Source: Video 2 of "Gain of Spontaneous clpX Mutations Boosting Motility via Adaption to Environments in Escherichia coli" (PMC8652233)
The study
The authors take a weakly motile E. coli K-12 parent strain, CY598 (NCM3722 with its fliC gene replaced by the working MG1655 version), incubate it on soft agar for days, pick bacteria from the swimming zones that appear, and compare these isolates with the parent.

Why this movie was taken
It belongs to a set that follows single cells of the parent and two isolates, CY706 and CY708, in liquid medium. From the file order this one is most likely CY706; no strain name is printed. Early exponential cells were diluted and put under a cover glass in a channel 15-20 µm deep, then filmed with a 10x phase-contrast objective at 10.06 frames per second; 302 frames would be about 30 s if none were dropped. The background has been darkened to black, and software draws each cell's track. Rainbow colours along a track give tracking time, not a fluorescent marker; which colour is earliest is not stated. Single panel. Scale bar 100 µm.

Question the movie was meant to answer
How do individual cells of this strain move in liquid, and how far do they travel?

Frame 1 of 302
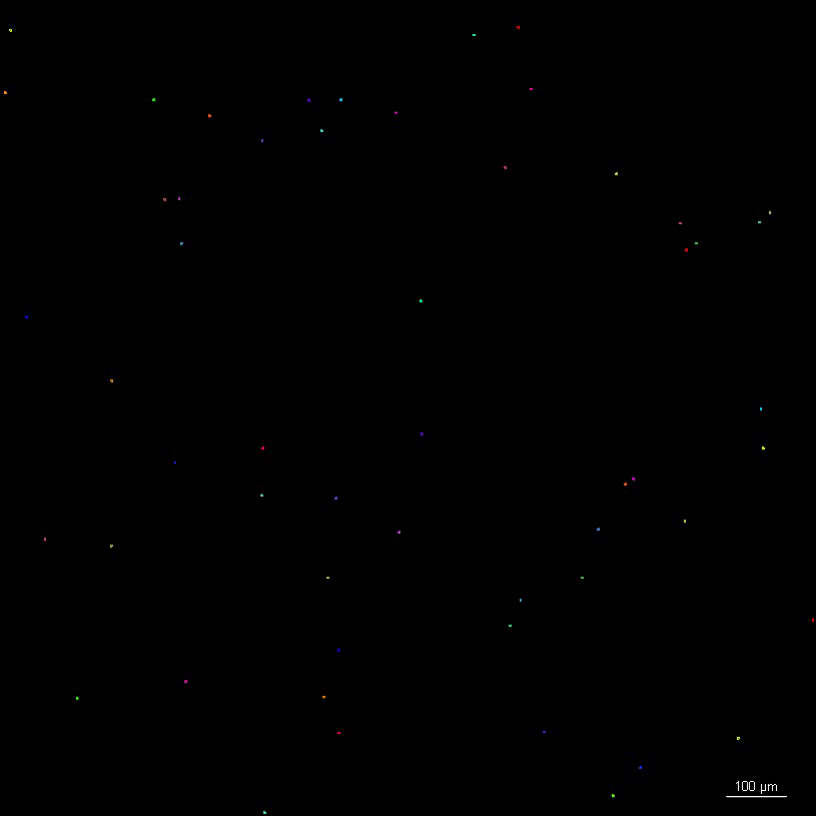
The system is a dilute suspension of single *E. coli* cells, probably the isolate CY706. Each rod, about 2 µm long, can carry several flagella: helical FliC filaments turned by membrane motors that run on proton flow through MotA/MotB stators. In *E. coli* generally, counterclockwise rotation bundles the filaments and drives a run of roughly 20 µm/s, while CheY-P binding switches motors clockwise, breaking the bundle into a tumble that reorients the cell. FlhDC controls whether a cell builds this machinery at all, so a culture can mix swimmers with non-flagellated cells.

The parent's weak motility could reflect too few flagellated cells, slow motors or abnormal switching. Tracking separates these: swimmers should travel tens to hundreds of micrometres in 30 s, whereas cells without working flagella should only jiggle by Brownian motion within several micrometres.

At this first instant, about 54 cells lie scattered across a field some 1.4 mm wide, mostly tens of micrometres apart, so most should swim without colliding, though a few close pairs could confuse tracking. Each cell is only a point with no path behind it, and flagella are not resolved, so swimmers and non-swimmers cannot yet be told apart.

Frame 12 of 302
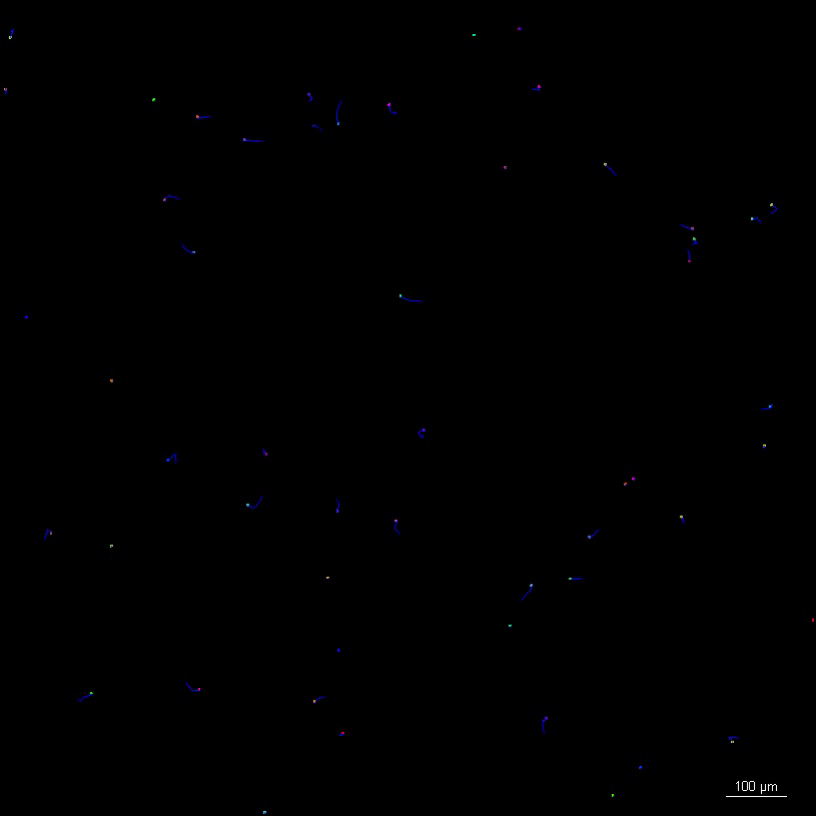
Most cells are already swimming under flagellar power. In about 1.1 s, roughly two-thirds of them lay down directed paths, commonly 10-30 µm long and up to nearly 40 µm, or about 10-35 µm/s. Brownian motion would move a cell this size only about a micrometre in that time, so these cells must have working motors and a filament bundle pushing them. Their headings differ from cell to cell, which argues against drift of the fluid.

Many paths are nearly straight or gently curved, as expected for runs. A few bend sharply, including one V-shaped path, consistent with a tumble, so at least some motors probably switch direction. The spread in speed may reflect flagellar number, motor output, or swimming partly out of the focal plane.

About a third of the cells barely move. They could lack flagella, have paused or stopped motors, or be stuck to the glass; one second cannot separate these. One swimmer reaches a nearly still neighbour and the two merge into one point, so that track's identity is now uncertain.

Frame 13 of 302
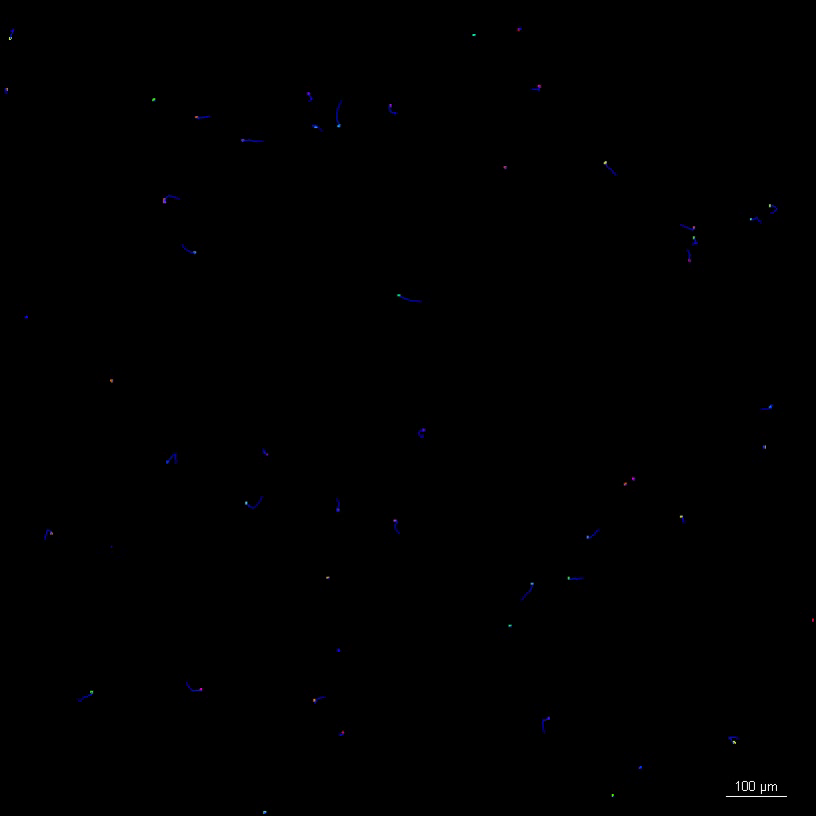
Flagellar bundles keep pushing the same swimmers along the headings they already had, and little else could change in a tenth of a second. The faster cells add roughly 2-3 µm, about one body length, or some 25-30 µm/s, in line with the speeds estimated before. A run in *E. coli* typically lasts about a second, so most cells should not tumble within one frame, and few headings change. One swimmer that had already begun to bend its path continues into the hook at undiminished pace, so its bundle is probably driving it again after a reorientation. The non-swimmers stay in place, which still does not tell paralysed cells from stuck ones.

One swimmer whose path lacked a cell mark has one again, while the mark of a nearly still cell almost vanishes. A still cell would diffuse only about 0.3 µm in this time, so that loss is probably missed detection, and such gaps could split tracks and understate the distance travelled.

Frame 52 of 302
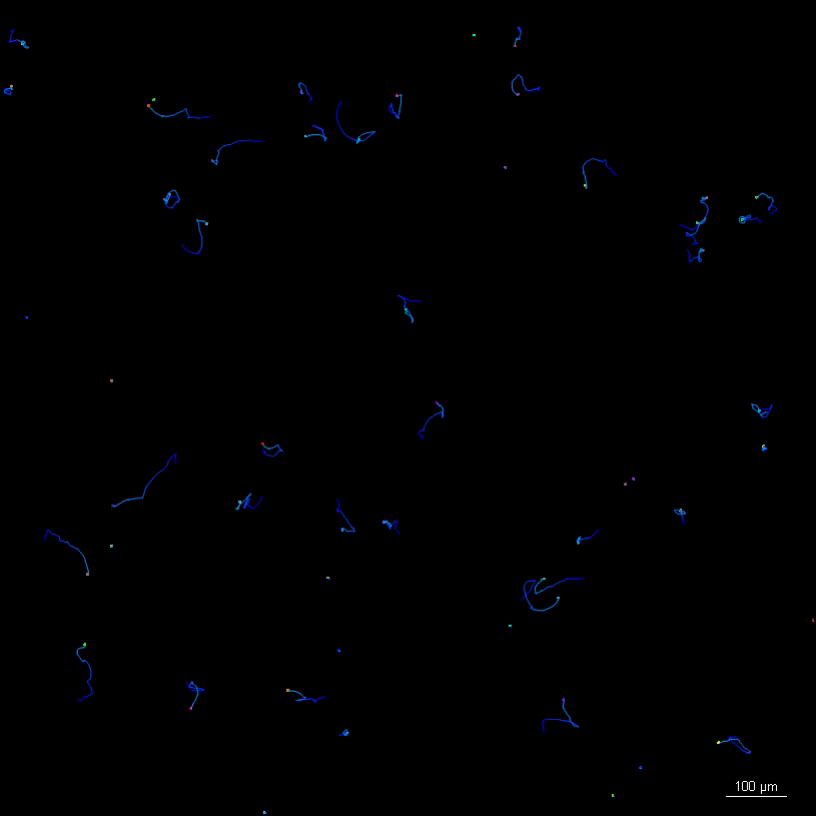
The motors are now visibly alternating between driving runs and reorienting the cells, so path length and distance gained come apart. In about four seconds, many swimmers make one to several sharp turns joined by smooth stretches, as expected if CheY-P repeatedly triggers tumbles, although the bundles themselves are unseen. One cell with few turns gets about 130 µm from its start at nearly 30 µm/s, while others double back or loop and stay within 20-40 µm.

Some arcs curve clockwise and others counterclockwise. In other work, counter-rotation of body and bundle near a wall bends runs into circles, and opposite walls give opposite senses; this shallow channel could do the same, though rotational diffusion also bends paths.

About 15 cells shift less than 1-2 µm, little even for free diffusion, so several are probably stuck to the glass. One cell that looked still then swims off about 30 µm, so immobility need not mean lack of flagella. The nearly lost still cell is detected again in place, supporting missed detection.

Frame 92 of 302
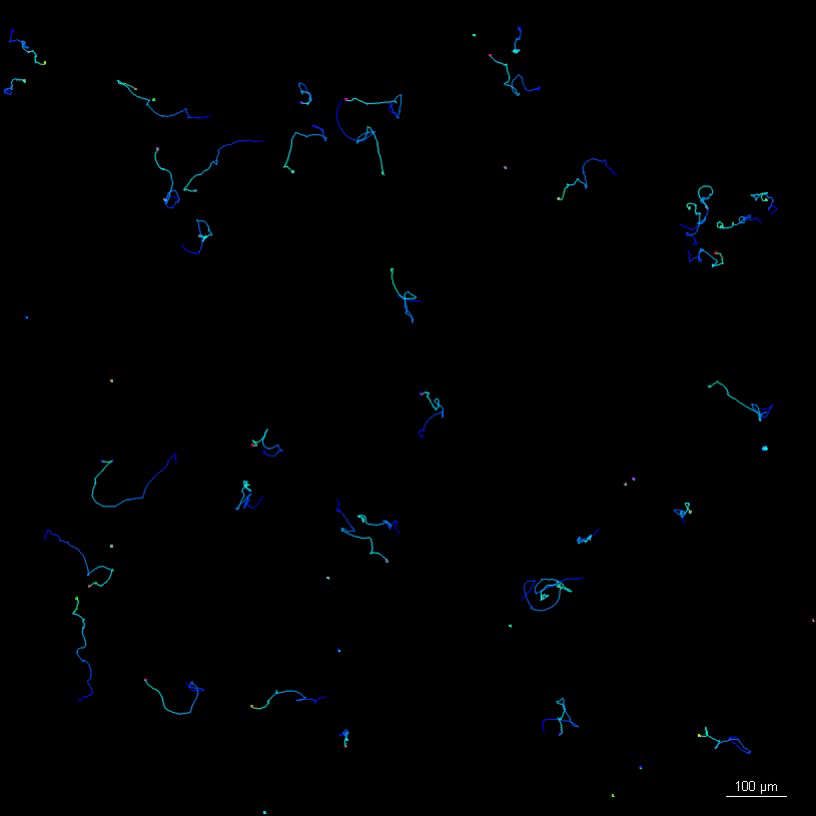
The swimmers are now behaving like a persistent random walk: propulsion continues, but reorientation increasingly decides how far each cell gets. One fast cell swims about 120 µm more at roughly 30 µm/s, yet it bends through a U-turn and reverses, ending no farther from its start than before. A wavier neighbour keeps its general heading and reaches nearly 170 µm from its origin.

Confinement can be temporary. Two cells that had been looping in small areas leave on runs of about 80-100 µm, so their earlier tangles probably reflect clustered tumbles rather than weak motors.

One track closes a circle some 60 µm across and another cell makes a much tighter loop, strengthening the case for swimming along a wall.

The roughly 15 still cells remain within about 1-2 µm after nine seconds, when free diffusion should typically give 3-4 µm. Most are therefore probably held on the glass, so their stillness says little about their flagella.

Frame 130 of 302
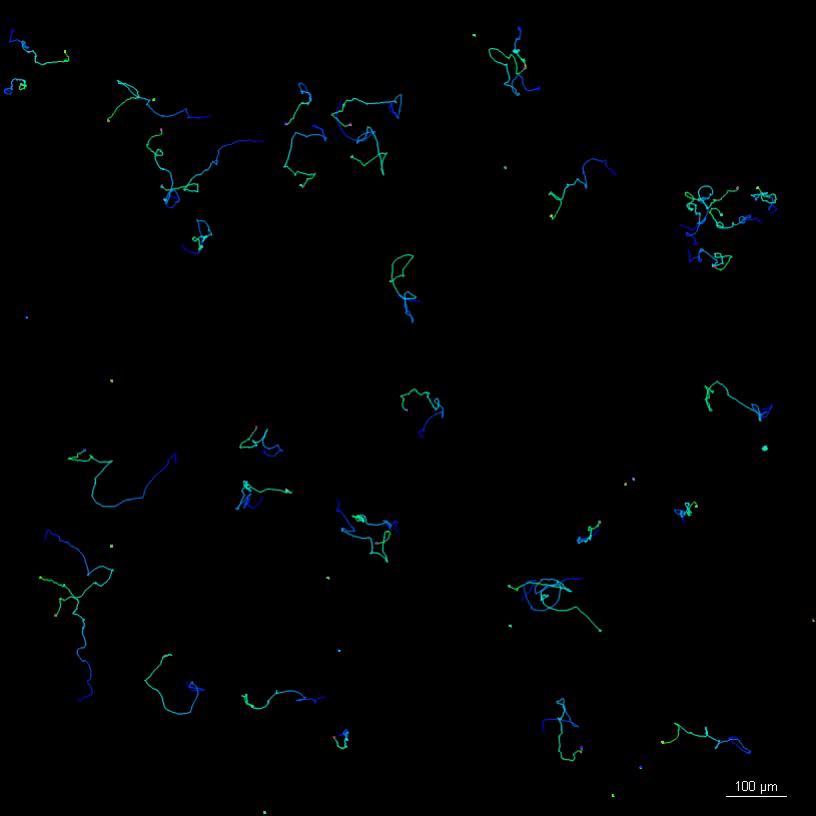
Motors keep driving and reorienting the cells with no sign of fading power, while escapes from confinement and returns both continue. The two cells around the old circular track leave in roughly opposite directions, covering about 85 and 120 µm, or roughly 23 and 32 µm/s, and another long-tangled cell breaks out on a nearly straight run of about 70 µm. Their exits suggest that longer runs, or release from wall-guided swimming, restored their spread without a need for stronger motors.

The cell that made the U-turn swims some 60 µm farther out, then doubles back. Another bends smoothly through a hook and returns to its earlier path, whereas others turn sharply several times within a small area, so gradual curving and probable tumbles both limit net distance.

Two swimmers cross paths near the wavy track, leaving their identities uncertain and the farther distance, just over 200 µm, provisional. The still cells remain fixed after nearly 13 s, further supporting attachment to the glass.

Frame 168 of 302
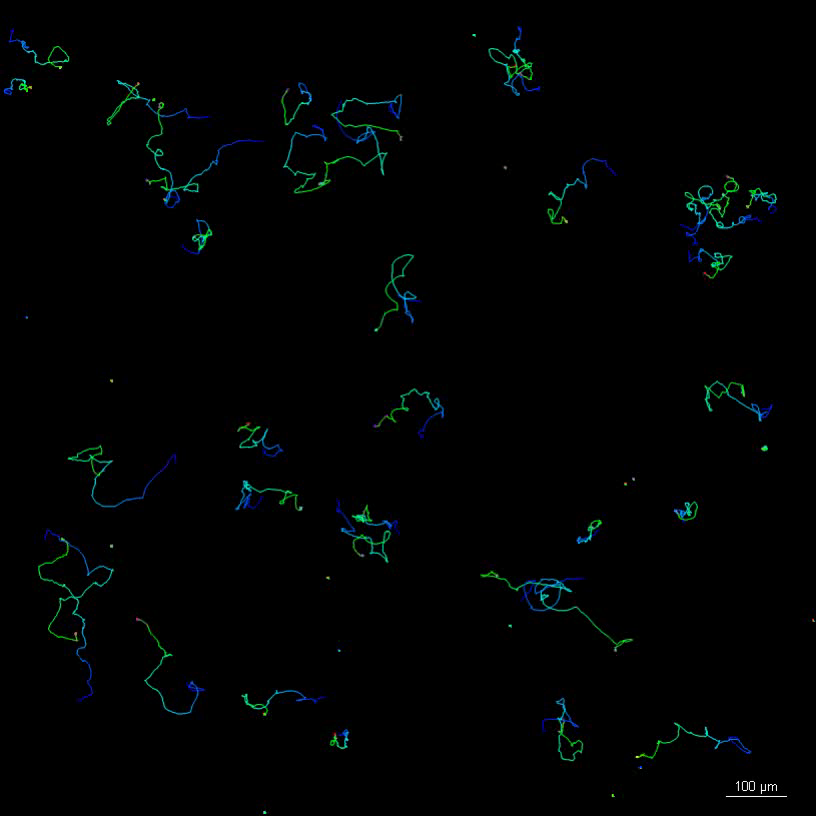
Turning now limits spread more than propulsion does: the bundles still drive swimmers at about 20-25 µm/s over 3.8 s, but many headings are lost or reversed. The two cells that left the circular track go only a few tens of micrometres farther before hooking back, so their long exits were single runs rather than a lasting change of state. Another nearly retraces its path for about 75 µm. Tumbles in *E. coli* average roughly 70°, so this could be a large-angle tumble or, as reported in jammed cells of a swarm and also in cells grown in bulk liquid [PMC7326100], a head-to-tail reversal.

Other swimmers add 75-85 µm on nearly straight or gently bent paths, one ending about 130 µm from its start. New closed loops, some 20-35 µm across, are compatible with wall-guided swimming.

Of the two cells that crossed by the wavy track, one is now either about 260 µm from its origin or nearly home, depending on identity. Two other swimmers, well away from them, merge into one point, adding a second ambiguity. The fixed cells remain in place.

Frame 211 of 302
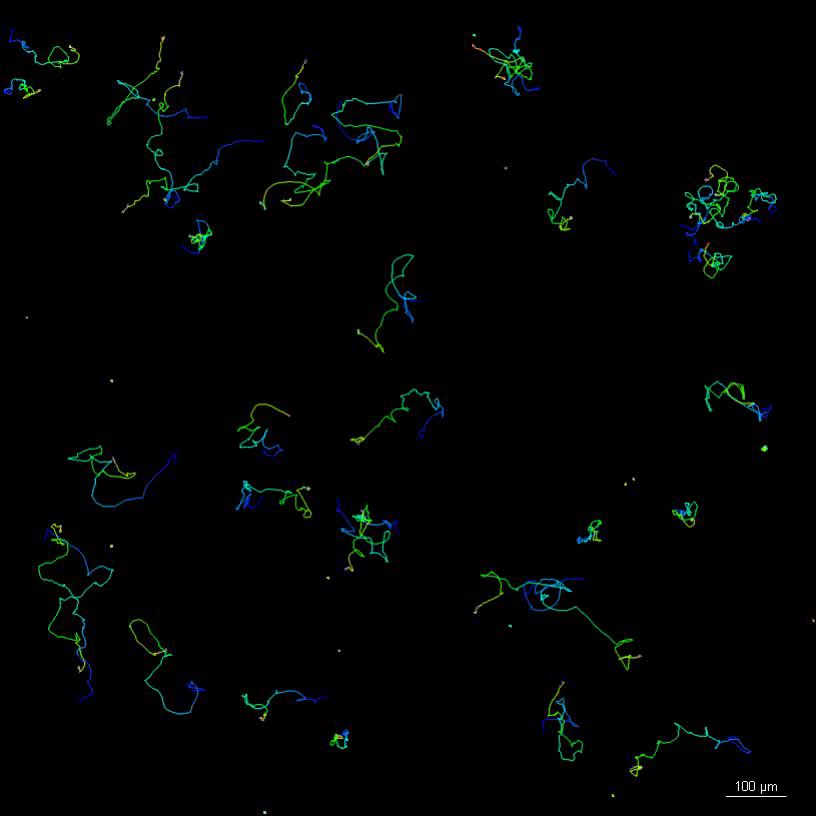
The swimmers keep exchanging distance gained for distance lost, with no sign of fading power about 21 s in. The cell that had run out to about 130 µm from its start makes a smooth U-turn and swims back onto its old path, now only about 60 µm out. Another cell makes a hairpin turn after a run of roughly 50 µm.

Others break free: the cell that had nearly retraced its path swims off on an almost straight run of about 85 µm, and one tangled near its origin for most of the film leaves by some 70 µm. Since confinement ends without an obvious change in speed, turn timing, more than motor strength, probably sets each cell's spread.

One swimmer sweeps through a smooth arc at 20-25 µm/s, again compatible with wall guidance. Another now loops tightly over the position of a fixed cell, making their identities uncertain; it could be briefly caught there. Most other fixed cells stay put.

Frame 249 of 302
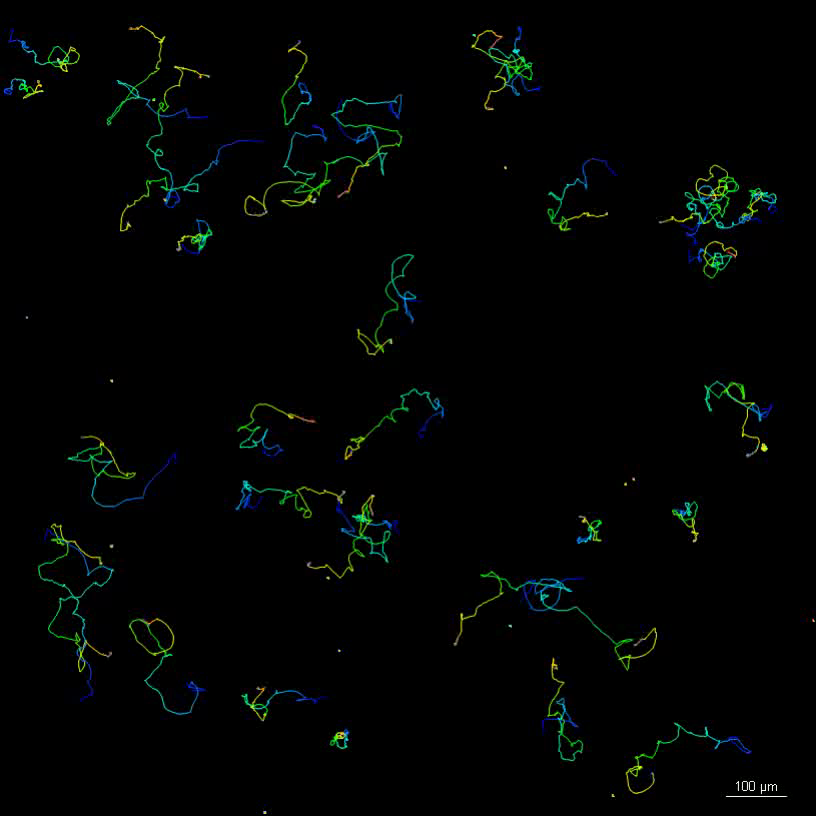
Smooth turning now shapes many paths: propelled cells curl back rather than spread. The cell that made the smooth U-turn circles a second time in the same rotational sense, closing a loop some 55 µm across. Three others sweep through hooks or partial loops about 35-50 µm wide, one of them at roughly 25 µm/s. Repeated turning of one sense is hard to get from random tumbles, so wall guidance gains support, though depth is unseen.

Two cells hover within several micrometres for about 1-2.5 s and then move off, one at around 25 µm/s. Recovery shows that the flagellar machinery was intact; they may have had clustered tumbles or brief contact with the glass, although lost detection could mimic a pause. Stalls therefore join turning as a limit on spread.

Elsewhere a cell leaves a dense tangle on a run of about 55 µm. Another swimmer passes close to a fixed cell without visibly sticking, while most fixed cells stay put.

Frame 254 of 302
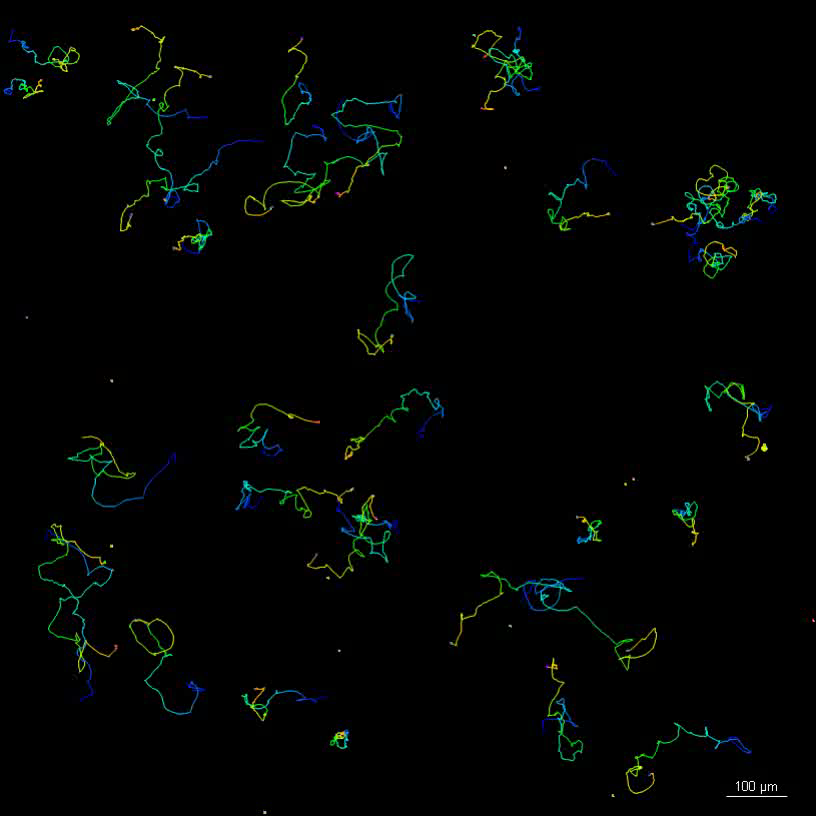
The same cells are still running, and a few have just changed direction. Half a second is shorter than a typical *E. coli* run (about 1 s), so most flagellar bundles should stay intact, and most headings hold. The cell that left the dense tangle extends its run by about 12 µm on the same line, roughly 24 µm/s.

Two other swimmers turn sharply, one by about 90° or more, then each covers some 15-20 µm at no less than the usual speed. An abrupt corner followed at once by full-speed swimming fits a brief tumble, with one or more motors switching clockwise and the bundle quickly re-forming, though depth and flagella are unseen. These corners contrast with the smooth loops attributed to wall guidance, so both kinds of turning probably still operate side by side.

Several other cells shift only a few micrometres, too little in this time to tell a stall from a tumble. The fixed cells remain in place.

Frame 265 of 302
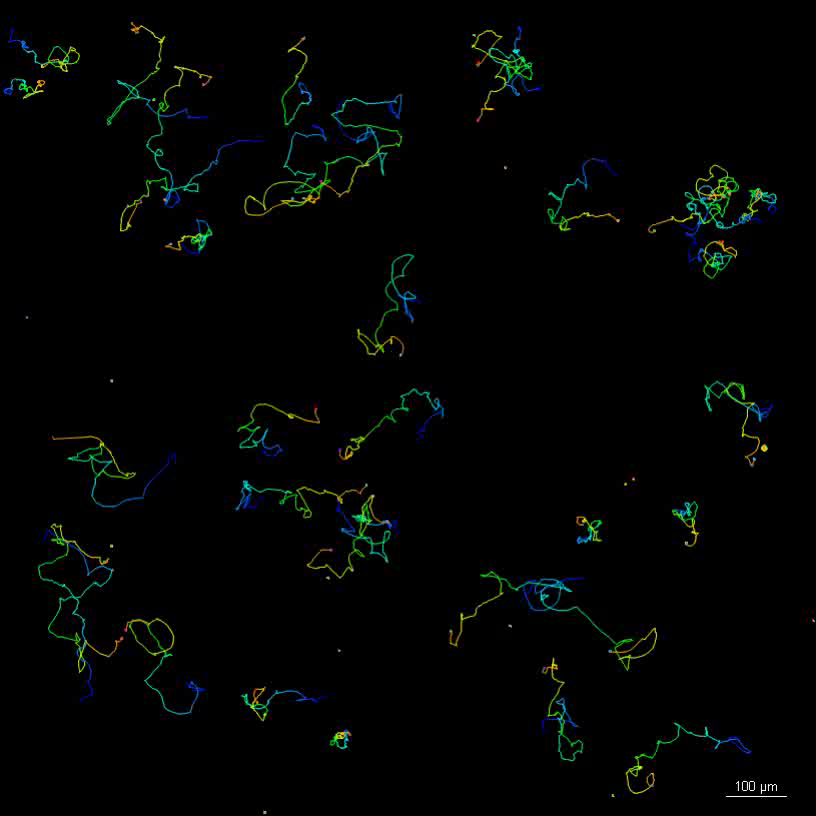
Flagellar bundles keep driving the swimmers, but in this 1.1 s several runs end or bend, as expected when it is about one run length. The cell that left the dense tangle curls into a hook after its long run. Another makes a roughly right-angle corner and then swims about 20 µm on the new heading, fitting a brief tumble and quick bundle re-formation. Elsewhere a cell sweeps through a tight smooth arc of about 30 µm, compatible with wall guidance. Others run on for about 20-30 µm, so propulsion looks undiminished.

One track lengthens by almost 50 µm in only about 0.3 s, too fast for *E. coli*. The cell was probably undetected earlier, perhaps out of focus, so this segment gives displacement, not speed.

The cell that circled twice advances only about 10-15 µm and a neighbour comes within about 20 µm, so an identity mix-up is possible. Most fixed cells remain in place.

